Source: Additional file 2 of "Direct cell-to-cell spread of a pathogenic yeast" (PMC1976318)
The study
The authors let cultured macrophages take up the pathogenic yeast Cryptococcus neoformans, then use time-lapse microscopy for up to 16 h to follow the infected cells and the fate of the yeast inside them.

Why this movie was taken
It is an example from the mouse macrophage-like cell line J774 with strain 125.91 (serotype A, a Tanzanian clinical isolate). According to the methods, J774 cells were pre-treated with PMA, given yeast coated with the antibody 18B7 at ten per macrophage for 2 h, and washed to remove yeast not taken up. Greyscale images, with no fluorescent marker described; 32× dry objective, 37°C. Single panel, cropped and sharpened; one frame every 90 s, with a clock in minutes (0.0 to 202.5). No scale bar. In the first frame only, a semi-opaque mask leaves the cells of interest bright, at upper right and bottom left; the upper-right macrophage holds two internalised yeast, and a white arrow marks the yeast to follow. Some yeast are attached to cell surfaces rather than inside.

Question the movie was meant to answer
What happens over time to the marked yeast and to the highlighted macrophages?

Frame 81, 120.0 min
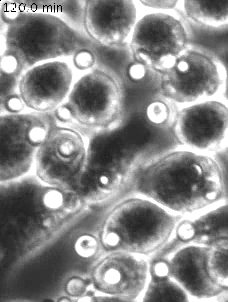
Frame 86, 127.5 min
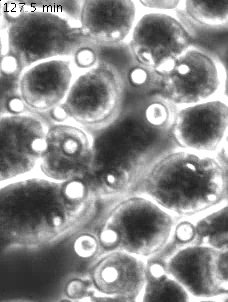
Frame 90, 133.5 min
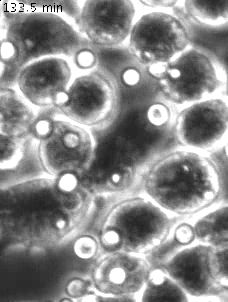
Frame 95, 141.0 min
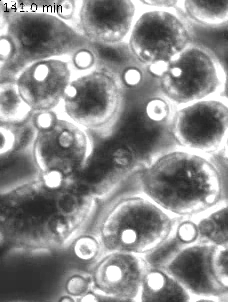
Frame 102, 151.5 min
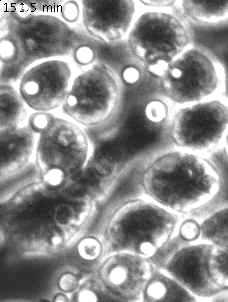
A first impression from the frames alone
A rimmed compartment leaves one intact macrophage and ends up in its neighbour, consistent with non-lytic transfer of a yeast. Seen: the upper cell's left-hand sphere rides at its leading tip (frames 67-78). It meets the lower-left cell at frames 81-82 and is hidden by the very refractile edge yeast until about frame 89. A sphere of similar width then lies at almost the same place inside the lower-left margin (frames 90-93). After the cells separate (about frames 111-113) that sphere stays in the lower-left cell, the upper cell keeps only one sphere, and neither cell lyses. Inference: the yeast passed directly from cell to cell, which would spread infection without exposing it outside the cells. The membrane crossing itself is not resolved.

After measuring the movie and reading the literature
A yeast seems to pass between two macrophages
In one event, a yeast-sized compartment carried at the tip of a mouse macrophage is afterwards found in the neighbour it touched, with neither cell bursting; the authors published this movie to show exactly that event.

The membrane crossing cannot be tested here: nothing is labelled and the contact lies beside a saturated yeast. One test came out against the reading. The donor sphere and the recipient sphere do not resemble each other more than random places do (0.57-0.65 against a random 90th percentile of 0.73). Identity therefore rests on place, timing and counts, in one event in one pair of cells.

What is seen is still clear. The upper macrophage's left-hand sphere is followed from frame 46 to 78 as the cell stretches downward, until it fills the leading tip. At frames 80-81 the tip reaches the lower-left macrophage next to a very bright yeast on that cell's edge. At frames 82-83 an outline still shows beside the bright yeast, apart from the donor's dark cytoplasm. It is hidden for about five frames and is clear again at frames 89-90, about 6 px from its last clear position although it is about 20 px wide. Where the rim can be fitted its radius is about 10 px before and after, though fits fail at several donor frames.

After the cells part, the sphere stays in the recipient to frame 136. The donor's remaining sphere moves 16 px the other way. Step-by-step movement follows the recipient's own body in y (0.79) but hardly in x (0.16). The donor then holds one yeast-sized sphere, counted by eye. Neither cell lyses. The recipient's own bright-cored body is tracked separately from frame 41. Isolated ring-like scores occur in the recipient before contact at frames 46-54, without persistence, and the area under the bright yeast could not be searched. There is no splice or jump.

The observation is confirmed and the interpretation partly supported. A change of host cell is very likely. Protection from extracellular exposure is untested: fusion, uptake of the donor's tip, and release with immediate phagocytosis would look alike. Later work describes the last.

The finding is not new. The legend of Additional file 2 states the same transfer between the same two cells. Additional file 1 and Figure 1 show one further event, in human cells, and PMC1988836 reports the phenomenon independently.

Two small leftovers remain. The legend gives about 115 min, but at 115.5 min the sphere is still in the donor; crossing falls at about 120-133 min. And this recipient may already have contained a yeast, which is an inference from one unlabelled body.

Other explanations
1. Release followed at once by phagocytosis at the contact. For: the mechanism given for dragotcytosis. Against: no free bright yeast seen at frames 80-90, though the saturated yeast could hide one. About 0.4.
2. Recipient engulfs a pinched-off donor tip (trogocytosis-like). For: the sphere fills a narrow donor tip at frames 78-80 and appears apart from the donor's dark cytoplasm at 82-83; known in bacteria (abstracts only). Against: no neck or double membrane resolved. About 0.2.
3. Fusion at the contact, as the source paper proposes. Not resolved. About 0.3. (1-3 are routes of transfer.)
4. The sphere is the recipient's own vacuole newly visible. For: appearance match is not discriminating, isolated ring scores before contact, and the area under the edge yeast is untestable. Against: the known own body is tracked separately from frame 41 to 136 and the donor loses a sphere at the same time. About 0.05.
5. A donor extension holding the sphere merely lies under the recipient. For: cells stay in contact to about frame 111; weak x-step correlation. Against: sphere stays in the rounded recipient for 23 more frames while the donor's sphere moves oppositely. About 0.03.
6. Drift or splice: excluded by a check.

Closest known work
Nearest: PMC1976318 (opened in full), the same movie and same event, so nothing is left as new in the main claim.
PMC1988836 (opened, passages): same phenomenon in murine macrophages with 18B7, about 2% of infected cells, actin-dependent, fusion with uninfected cells; different movies.
PMC9302974 (opened, passages): dragotcytosis as sequential exocytosis and phagocytosis; differs in mechanism.
PMC6746390, PMC4786427, PMC6499538 (abstracts only): fungal shuttling between leukocytes in zebrafish, and trogocytosis-associated bacterial transfer; different pathogens or cells.
Left over: only the possible prior infection of this recipient, and a timing difference of a few minutes.

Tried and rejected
Ring fits and tracks at frames 81-88: lock onto the edge yeast's halo. Normalised ring map: responds to cell centres as strongly as to the sphere. Fixed-template identity test: came out against (0.57-0.65, null 95th percentile 0.80). Ring fit on the donor's retained sphere: failed, so that count is visual. The dark round object left of the donor at frames 2-37 as the sphere's origin: at frames 38-41 it and the ring are separate.

